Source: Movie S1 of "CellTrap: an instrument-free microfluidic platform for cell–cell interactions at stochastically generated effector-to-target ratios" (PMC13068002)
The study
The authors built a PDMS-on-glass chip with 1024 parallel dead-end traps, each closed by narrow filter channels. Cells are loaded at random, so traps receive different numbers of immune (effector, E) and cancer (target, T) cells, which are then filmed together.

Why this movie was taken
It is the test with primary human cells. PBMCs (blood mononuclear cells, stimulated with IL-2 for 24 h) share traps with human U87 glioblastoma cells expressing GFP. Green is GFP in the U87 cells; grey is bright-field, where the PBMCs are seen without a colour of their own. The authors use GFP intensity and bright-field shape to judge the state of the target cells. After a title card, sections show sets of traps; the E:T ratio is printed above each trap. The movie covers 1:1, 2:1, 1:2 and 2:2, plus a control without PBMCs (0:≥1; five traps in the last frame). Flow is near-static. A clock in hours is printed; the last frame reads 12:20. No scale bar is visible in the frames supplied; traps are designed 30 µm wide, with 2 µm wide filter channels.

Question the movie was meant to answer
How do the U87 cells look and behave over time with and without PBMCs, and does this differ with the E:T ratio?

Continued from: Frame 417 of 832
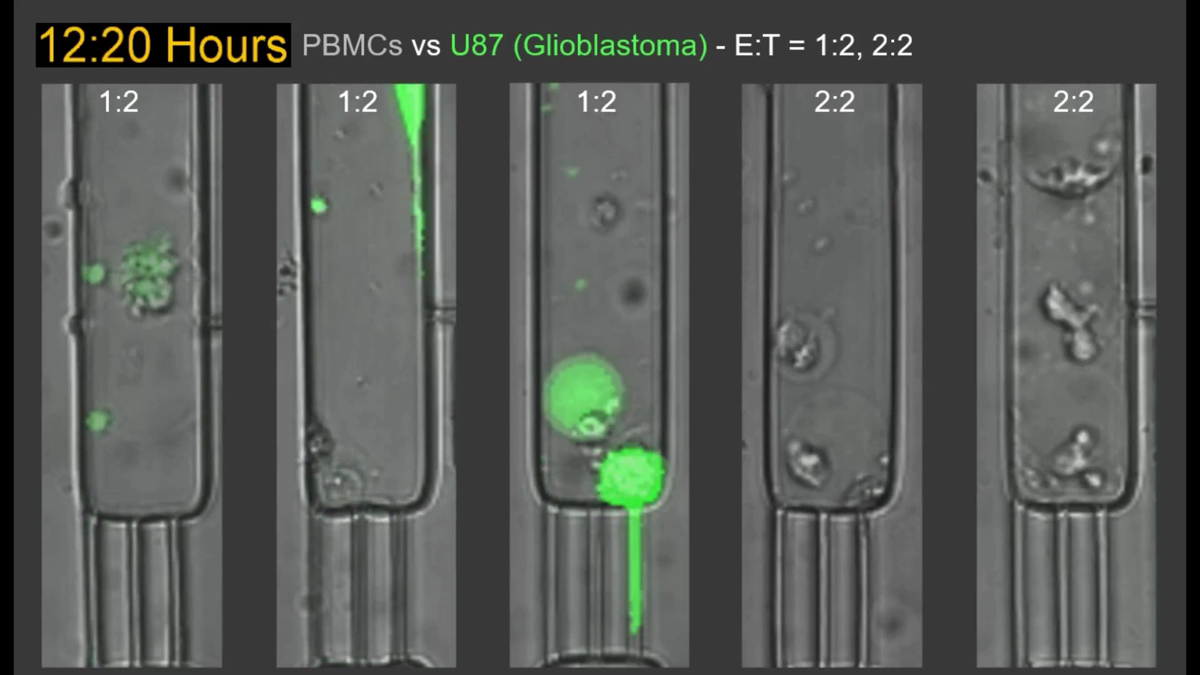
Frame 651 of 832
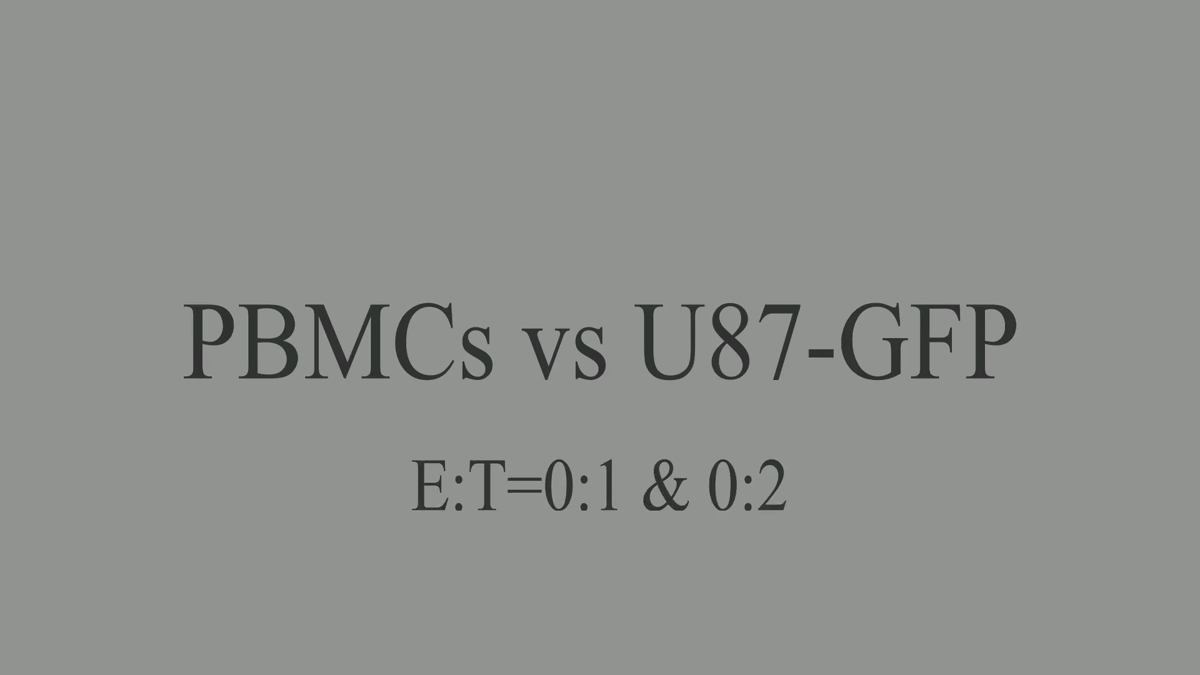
A second PBMC does not clearly hasten U87 death. Four of five brightly labelled 2:1 targets swell and lose most of their GFP by 12:20, but at times spread as widely as at 1:1. The first swells at 03:20 and is a ghost by 03:40. The fifth, bright at 05:40 with a round PBMC against it, balloons across the trap at 06:20 and is pale by 07:00. The second swells at 05:00 and then dims over several hours, suggesting a slow leak. The fourth keeps sending processes into the filters until 08:00, rounds up, swells by 09:00 and dims at 10:40. The third blebs, then widens from about 14 to 18 µm between 02:40 and 03:00, roughly doubling its volume, yet lies still with most of its GFP to 12:20, so swelling need not end in rupture here.

Effectors fare differently too. The fourth trap's round PBMC turns granular by 03:00, stays off the target and carries a clear bleb by 09:40, so it is probably dying; the fifth trap's elongated PBMC still changes shape at 12:20. Starting conditions were unequal: granular debris lies in the second and fourth traps, and a dim GFP-positive body in the second probably bursts at 02:40.

The next traps will hold no PBMCs, as the card now reads E:T = 0:1 & 0:2. They test whether confinement, imaging and near-static flow alone can make U87 cells balloon.

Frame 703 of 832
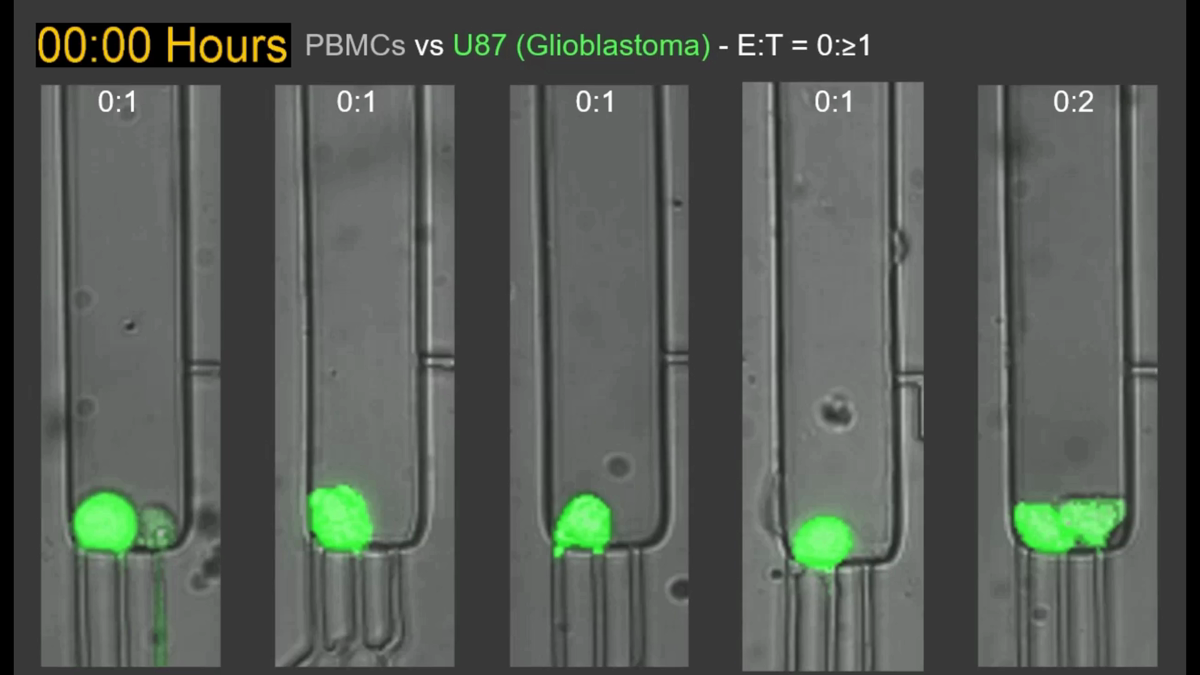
The control U87 cells start in much the same state as those loaded with PBMCs: pressed against the filter end, mostly rounded and strongly GFP-positive, so their membranes are probably intact. The single bright targets are roughly 15–19 µm across by the trap design. The third and fourth already push small GFP-filled tips into the filter mouths, from loading pressure or early probing. The 0:2 pair is flattened together, with patchier GFP in one partner.

The first trap is less clean than its 0:1 label. Beside the bright U87 lies a dim, granular body about 10 µm wide, above a GFP-positive strand in the filter channel. It may be a damaged U87, a fragment sheared during loading, or a second cell that expresses little GFP. A dim target therefore need not have met an immune cell, which strengthens my caution about the dim 2:2 target and keeps squeezing possible for GFP seen in filters at 0 h.

Unlabelled bodies in the third and fourth traps are probably debris, though a stray PBMC cannot be excluded. Survival is still untested.

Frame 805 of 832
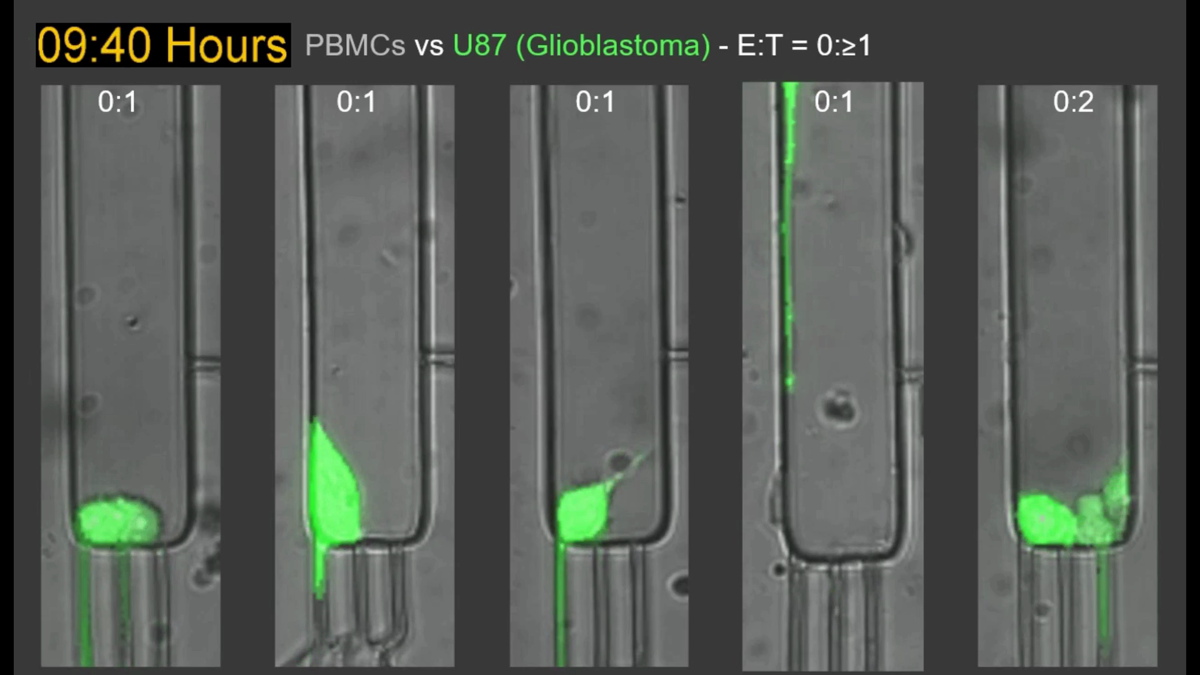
Without PBMCs, the U87 cells stay alive and motile to 09:40: none balloons into a GFP-poor ghost, whereas three of five targets had lost most of their GFP by about 08:20 at 1:1, and by about 08:00 at 2:1. Confinement, imaging and near-static flow are therefore unlikely to explain those deaths, although secreted factors are not excluded and the traps are selected.

The fourth cell enters a filter at 02:00, pushes much of itself in by 03:20, withdraws, then repolarises and crawls roughly 70 µm up the wall from 04:40 to 08:00, by the trap design. Only a trailing process remains in view at 09:40, so it left rather than died. The second sends a long process up the wall from 03:00 and retracts it by about 06:20, and the third also extends and retracts processes, probably through cycles of actin-driven protrusion and contraction.

The first cell dims as it spreads, most at 02:00, then regains brightness as it compacts, so dimming alone is not leakage. One 0:2 partner stays patchy and may be unhealthy. Unlabelled bodies in the third and fourth traps barely move, favouring debris.

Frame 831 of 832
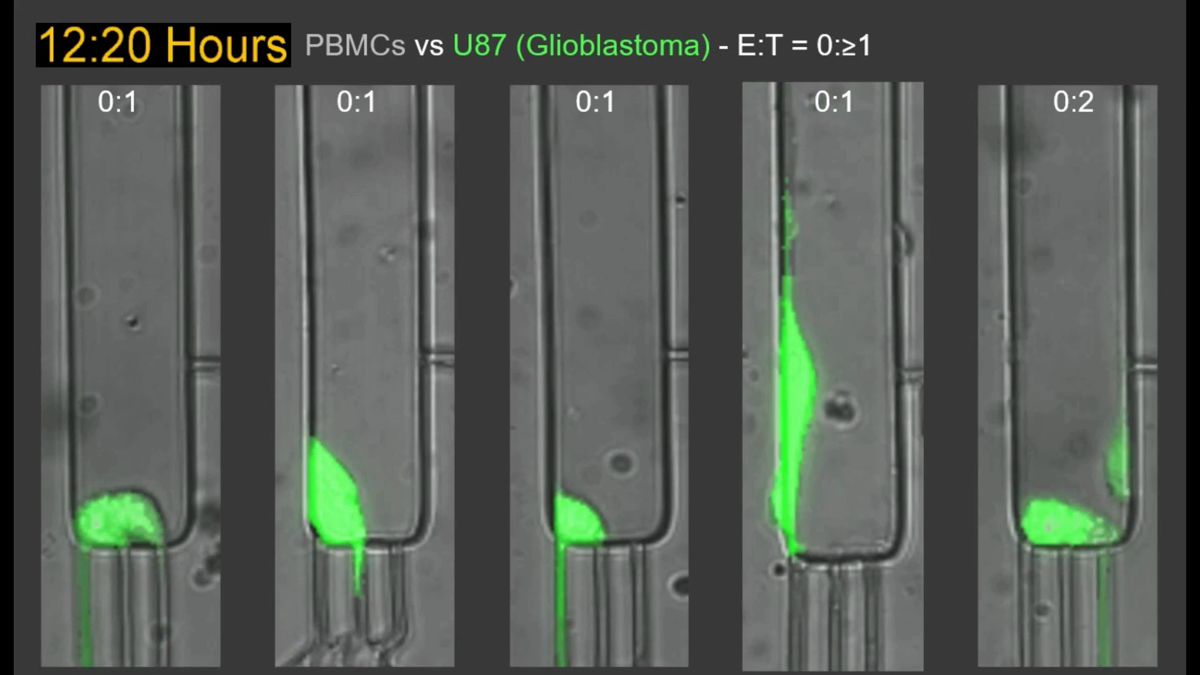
Without PBMCs, the U87 cells keep their GFP and stay mobile to 12:20, and none balloons or fades into a ghost, whereas all five 1:1 targets and four of five 2:1 targets lost most of their GFP by about then. This strengthens the case that those deaths depended on PBMCs, although secreted factors and trap selection remain open. Both 2:2 pairs were lost while some 1:2 targets survived, but death times at 2:1 and 1:1 overlapped widely and the traps are few, so a ratio effect remains unproven.

The fourth cell's exit was temporary. Its trailing process shortens by 10:20, then extends back toward the filters ahead of the returning body at 11:00, so front and rear have probably exchanged roles. From 11:20 to 12:20 the body crawls roughly 60 µm, by the trap design, leaving a thin, beaded tail.

The second cell withdraws one filter process and sends out another. In the 0:2 trap, a dim GFP-positive body separates along the wall by 12:20, probably the patchy partner, though a fragment is possible.

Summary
Randomly loaded traps confine U87 cells with one, two or no PBMCs, so each tumour cell's fate reflects a few local encounters. The U87 cells start mostly rounded with strong cytosolic GFP. In 1:1 traps, targets round or bleb, swell and lose GFP. One is lost before 05:00, three by about 08:20, and the last two between 10:20 and 12:00. The final steps can fit within 20 min, suggesting membrane failure.

In 2:1 traps, four of five brightly labelled targets lose most of their GFP, between about 03:40 and 11:00; the third swells at 03:00 but keeps most of its GFP to 12:20. One PBMC there turns granular and blebs, so it is probably dying. In 2:2 traps, one target in each is lysing by 01:20–01:40, and both pairs are lost by about 09:20, although one target was already compromised at 0 h. In 1:2 traps fates split: one target loses GFP between 10:40 and 11:00 while its partner crawls away bright.

Without PBMCs, U87 cells probe filters, retract and crawl to 12:20 without ballooning. Killing by perforin and granzymes would fit, but neither molecule is visible.

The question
Largely answered for PBMCs, not for ratio. With PBMCs, most displayed U87 cells balloon and lose GFP; without them, U87 cells keep GFP, and many stay motile, although one 0:2 partner is patchy. Six PBMC-free U87 cells in the paper's separate NK92 control movie also stay bright, to 12.5 h. Frame 181 (1:1, 09:40) against frames 805 and 831 (control, 09:40 and 12:20) shows this best, with frame 209 showing the last 1:1 deaths. The supplement says all five 1:1 targets lose membrane integrity after 5 h; here only one had lost its GFP by 05:00.

A ratio effect is suggested but not established. All five 1:1 targets and both 2:2 pairs were lost, while some 1:2 targets survived (frames 317, 417), but doubling the effectors from 1:1 to 2:1 gave overlapping death times and left one target holding its GFP. Traps are few and selected, starting health differed (frame 287), some traps hold debris, and PBMC types are unknown.

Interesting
1. Dying U87 cells swell before losing GFP; the fifth 1:1 target's balloon nearly fills the 30 µm trap width at 09:40. One 2:1 target roughly doubles its volume within 20 min yet holds its GFP for over 9 h, so swelling and leakage can be uncoupled. This could be perforin lysis, gasdermin-E pyroptosis after granzyme or caspase cleavage, or secondary necrosis. The swelling is clear; the mechanism is a guess. Test with caspase and membrane-integrity dyes, GSDME knockout and concanamycin A.

2. Death times vary widely at one ratio, from 03:40 to about 11:00 at 2:1, and 1:2 neighbours diverge. One 1:1 target lyses within an hour of a renewed PBMC contact at 07:00, but one 1:2 target balloons more than 8 h after its PBMC left. Effector identity, number of hits or target health could explain this; in other work, sublethal hits from T cells add up if they come close together (PMC8410835). The spread is clear, its cause uncertain. Test by labelling CD56 and CD8, logging contacts with target calcium imaging, and blocking perforin.

3. U87 cells push processes into 2 µm filters without PBMCs, and one control cell reverses direction, crawling roughly 60 µm in an hour. This may reflect confined glioma invasion. I am confident of the motility; active probing is probable, though flow could contribute. Test with an actin reporter, myosin II inhibition, a nuclear marker and reversed flow.

